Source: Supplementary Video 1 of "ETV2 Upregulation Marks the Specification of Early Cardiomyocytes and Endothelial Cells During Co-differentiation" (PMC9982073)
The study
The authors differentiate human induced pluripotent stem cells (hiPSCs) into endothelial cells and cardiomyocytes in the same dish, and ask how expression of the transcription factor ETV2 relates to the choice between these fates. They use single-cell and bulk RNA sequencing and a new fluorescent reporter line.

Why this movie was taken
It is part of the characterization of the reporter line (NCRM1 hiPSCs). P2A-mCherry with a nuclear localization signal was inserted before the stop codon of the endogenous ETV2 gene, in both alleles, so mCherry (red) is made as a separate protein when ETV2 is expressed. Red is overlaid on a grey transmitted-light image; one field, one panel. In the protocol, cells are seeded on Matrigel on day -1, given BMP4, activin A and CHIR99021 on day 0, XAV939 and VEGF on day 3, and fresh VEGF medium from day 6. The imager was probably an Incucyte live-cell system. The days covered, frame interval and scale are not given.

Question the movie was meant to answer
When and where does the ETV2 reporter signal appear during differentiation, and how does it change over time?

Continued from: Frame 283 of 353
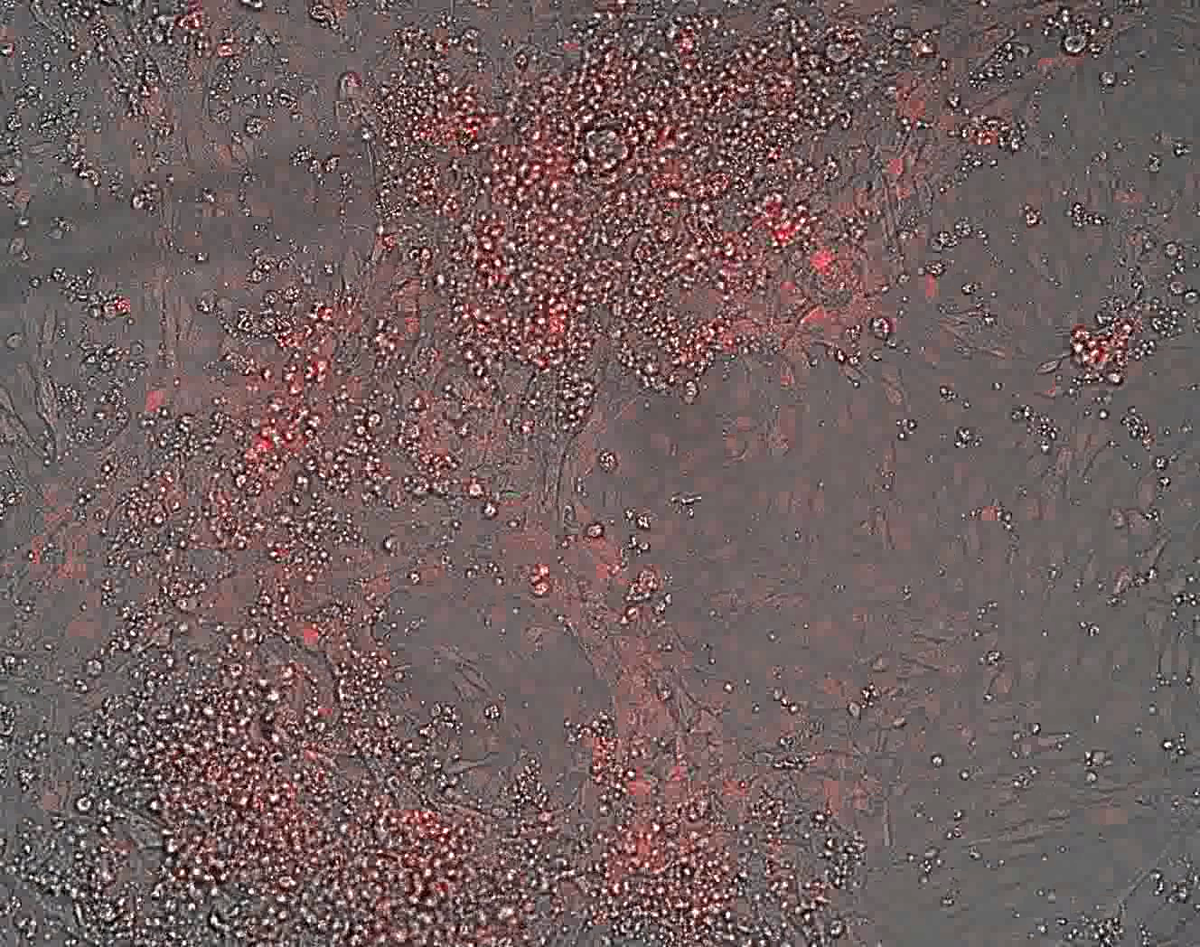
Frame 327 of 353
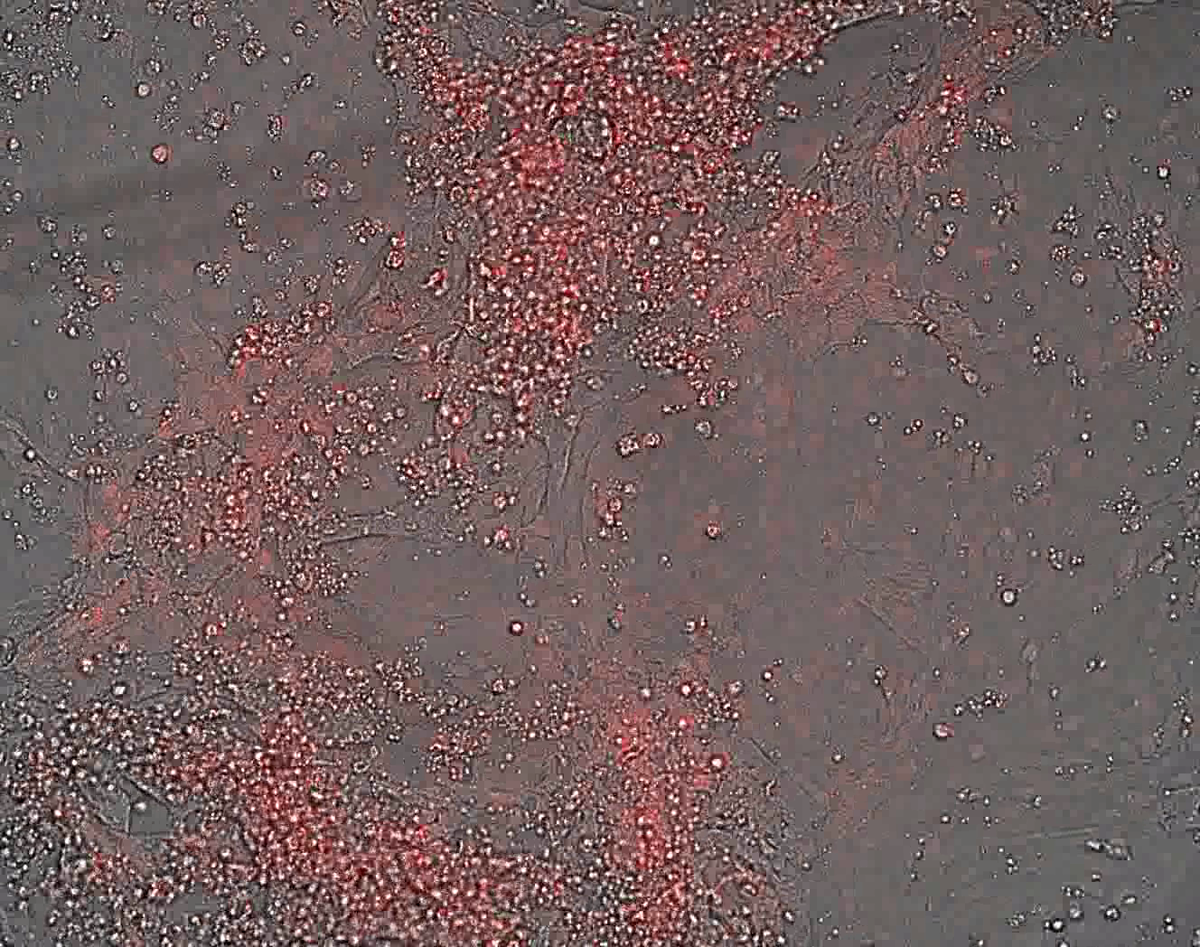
The adherent tissue is pulling together into fewer, denser masses and strands, probably through actomyosin contraction transmitted across cell-cell contacts. The upper mass narrows gradually, and late in the interval its upper right flank becomes a sharp, concave edge, the shape expected of a tissue stretched between anchored points. A separate strand of elongated cells now stands apart from that flank, while the lower left mass opens a small gap. The linking band noted earlier did not mature into a stable cord: its middle thinned, and its lower end condensed into a compact column. This argues for continuing remodelling and leaves endothelial identity undecided.

mCherry follows this condensation. The discrete bright patches beside the upper mass give way to diffuse, weaker signal, and patch contrast in flat cells falls further, consistent with stable reporter being lost or diluted after ETV2 falls. The masses and column look stronger partly because the whole field brightens within about three frames near 297, an imaging change; overlap and autofluorescence from the gathered round bodies probably add to it. Renewed ETV2 expression is not shown. Most flat cells remain faint.

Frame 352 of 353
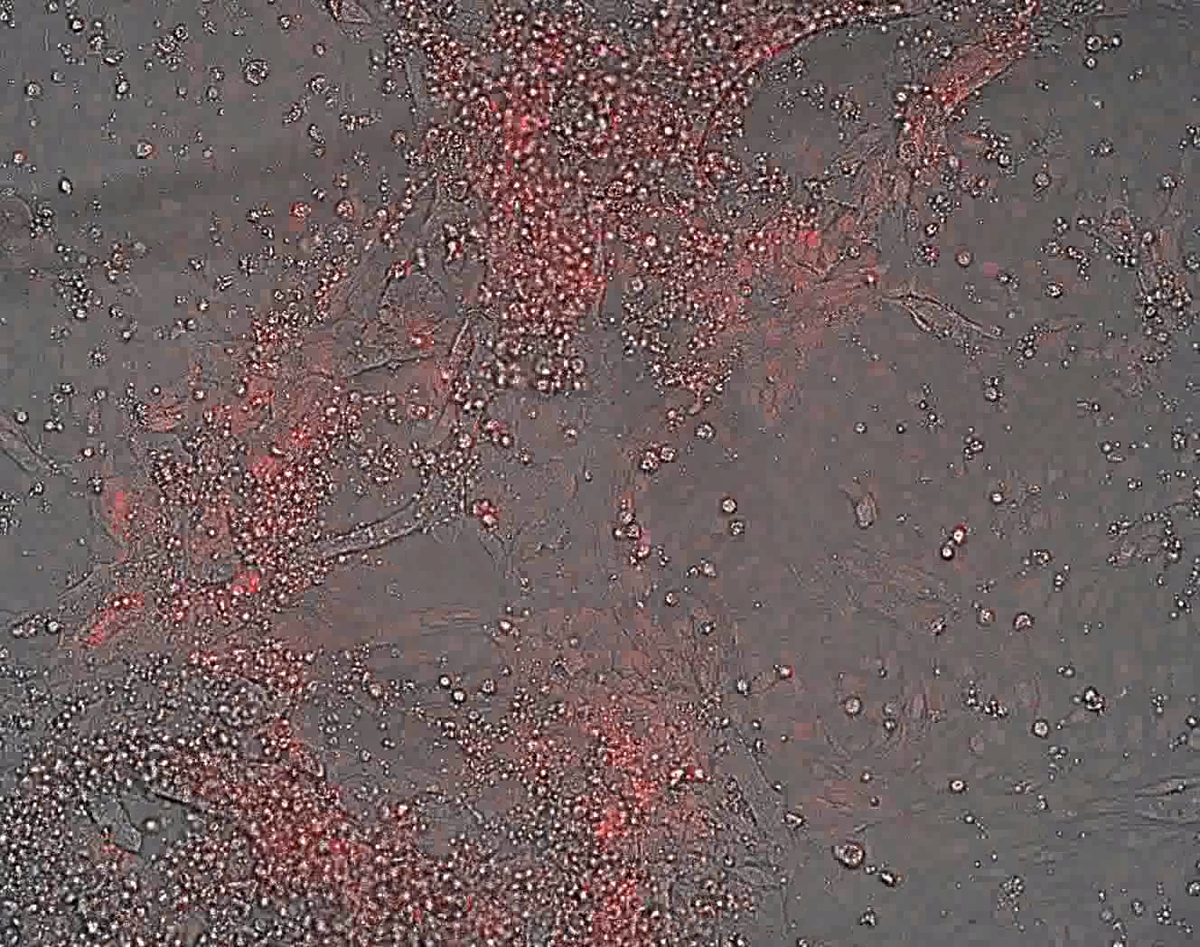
The adherent tissue keeps tightening into strands, with gradual local changes and no new large-scale movement. The strand beside the upper mass narrows into a taut band, and elongated cells bridging out from the left mass sharpen into a straight cable that stays anchored at both ends. Both fit actomyosin tension carried between attachment points. The thin upright cells below the upper mass become harder to see, having flattened or been drawn away. The lower column does the reverse: its upper end loosens into a fan of spindle-shaped cells, so condensation there was not permanent.

mCherry remains weak in most flat cells but persists in the strands, the tissue right of the upper mass and a few compact patches along the left mass. Those patches sharpen late, probably as reporter-retaining cells contract or overlap; they do not resolve as nuclei, so renewed ETV2 expression is not shown. The movie therefore ends with reduced, patchy reporter after a broad earlier wave, and with endothelial or cardiac fate undetermined.

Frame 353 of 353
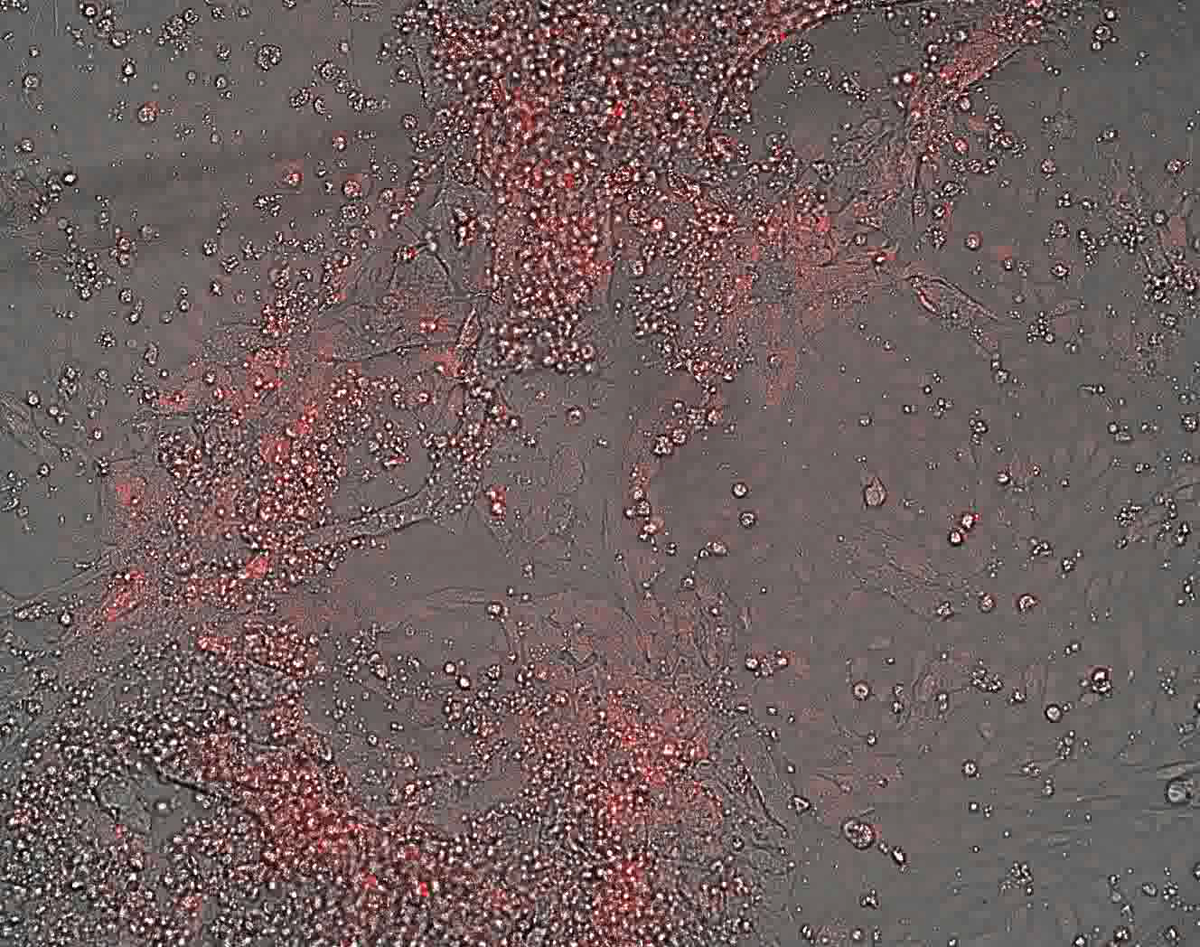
The tissue did not visibly remodel over this last step. The anchored strands, the cable from the left mass, isolated flat cells and most loose round bodies are all displaced by about the same small amount, so this is a field shift, not collective migration or a contraction. The cable still spans the same attachments, so the tension the cells probably carry between them is being held.

mCherry stays weak in most flat cells and persists in the strands, beside the upper mass and in the compact patches along the left mass. Those patches keep nearly the same brightness once the shift is allowed for. A few pinpoint signals have appeared over the debris-covered masses, but they are too small and abrupt to suggest new nuclear ETV2 expression; dying cells, debris or image noise are more likely. The culture ends with patchy residual reporter, which may outlast ETV2 itself, and without evidence for either endothelial or cardiac fate.

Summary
HiPSCs induced toward mesoderm pass through contraction, dispersal and a wave of ETV2 expression; the frame interval is unknown, so times are frame numbers. Cohesive islands first outpulled their grip on Matrigel, rounded and fused (frames 1-76), amid many small round, probably dying, bodies. Adhesion and migration then took over: mounds flattened into sheets (about 62-102), and thin, loosely spaced cells advanced over the clearing, as expected of mesenchymal-like mesoderm (114-194). ETV2 activation, reported by nuclear mCherry, first looked convincing in a few thin cells around 92-114, rose steeply between about 130 and 160, and then held a plateau to about 224. In other work, Etv2 is expressed briefly and starts a network that downstream factors such as Fli1 and Ets1 carry on in endothelium (PMC9203129). The field jumped at frame 195, but the same tissue stayed partly in view. mCherry patches in thin cells then waned gradually from about 225 to 310, while the layer tightened into strands and cables (283-353), probably through actomyosin tension. Residual reporter stayed patchy, and no marker revealed endothelial or cardiac fate.

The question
The movie answers in large part. ETV2 reporter is not convincing in the compact islands (frames 1-76), where signal follows thickness or lies along one side. It appears in a subset of thin cells near sheet margins (about 92-114), spreads through the migrating population (about 130-160), stays level to about 224, and fades slowly afterwards: patch contrast in flat cells is down by about a fifth at 239, a half at 283 and more than 60% by 327. Weak, patchy signal remains in strands and dense tissue to frame 353. This supports a heterogeneous, transient wave. Abrupt field-wide brightness changes (near 98, 185, 195, 225, 257, 297 and 329) affect debris and cells alike and should not be read as ETV2 switching. The protocol day of onset cannot be read, activation inside thick islands could have been missed, and stable mCherry means the fading lags behind any fall in ETV2 expression.

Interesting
1. Convincing reporter signal first appears where islands flatten and cells spread (about 92-114). Spreading or reduced crowding might promote ETV2 expression, or thin cells may simply be easier to read; confidence is low. Confocal imaging of whole islands, plus micropatterns or myosin inhibition at a fixed protocol day, would separate these.

2. Neighbouring spread cells differ in mCherry, and several spindles ahead of the front stay nearly negative (114-158). This unevenness is fairly certain; its link to fate is a guess. In the paper's second movie, the culture labelled ETV2+CD144- moves rhythmically, as beating heart muscle would, while the ETV2-CD144- culture shows no such clear beat, so reporter signal alone should not be read as endothelial commitment. Tracking single cells, then staining for CD31, VE-cadherin and cardiac troponin T, would test whether reporter level or duration predicts fate.

3. Late residual reporter lies mainly in strands and dense tissue (283-353). Positive cells may sort together, dilute mCherry more slowly or still express ETV2, though overlap and autofluorescence also add signal; confidence is low to moderate. ETV2 RNA in situ hybridization, a destabilized reporter and parental cells without mCherry would distinguish these.

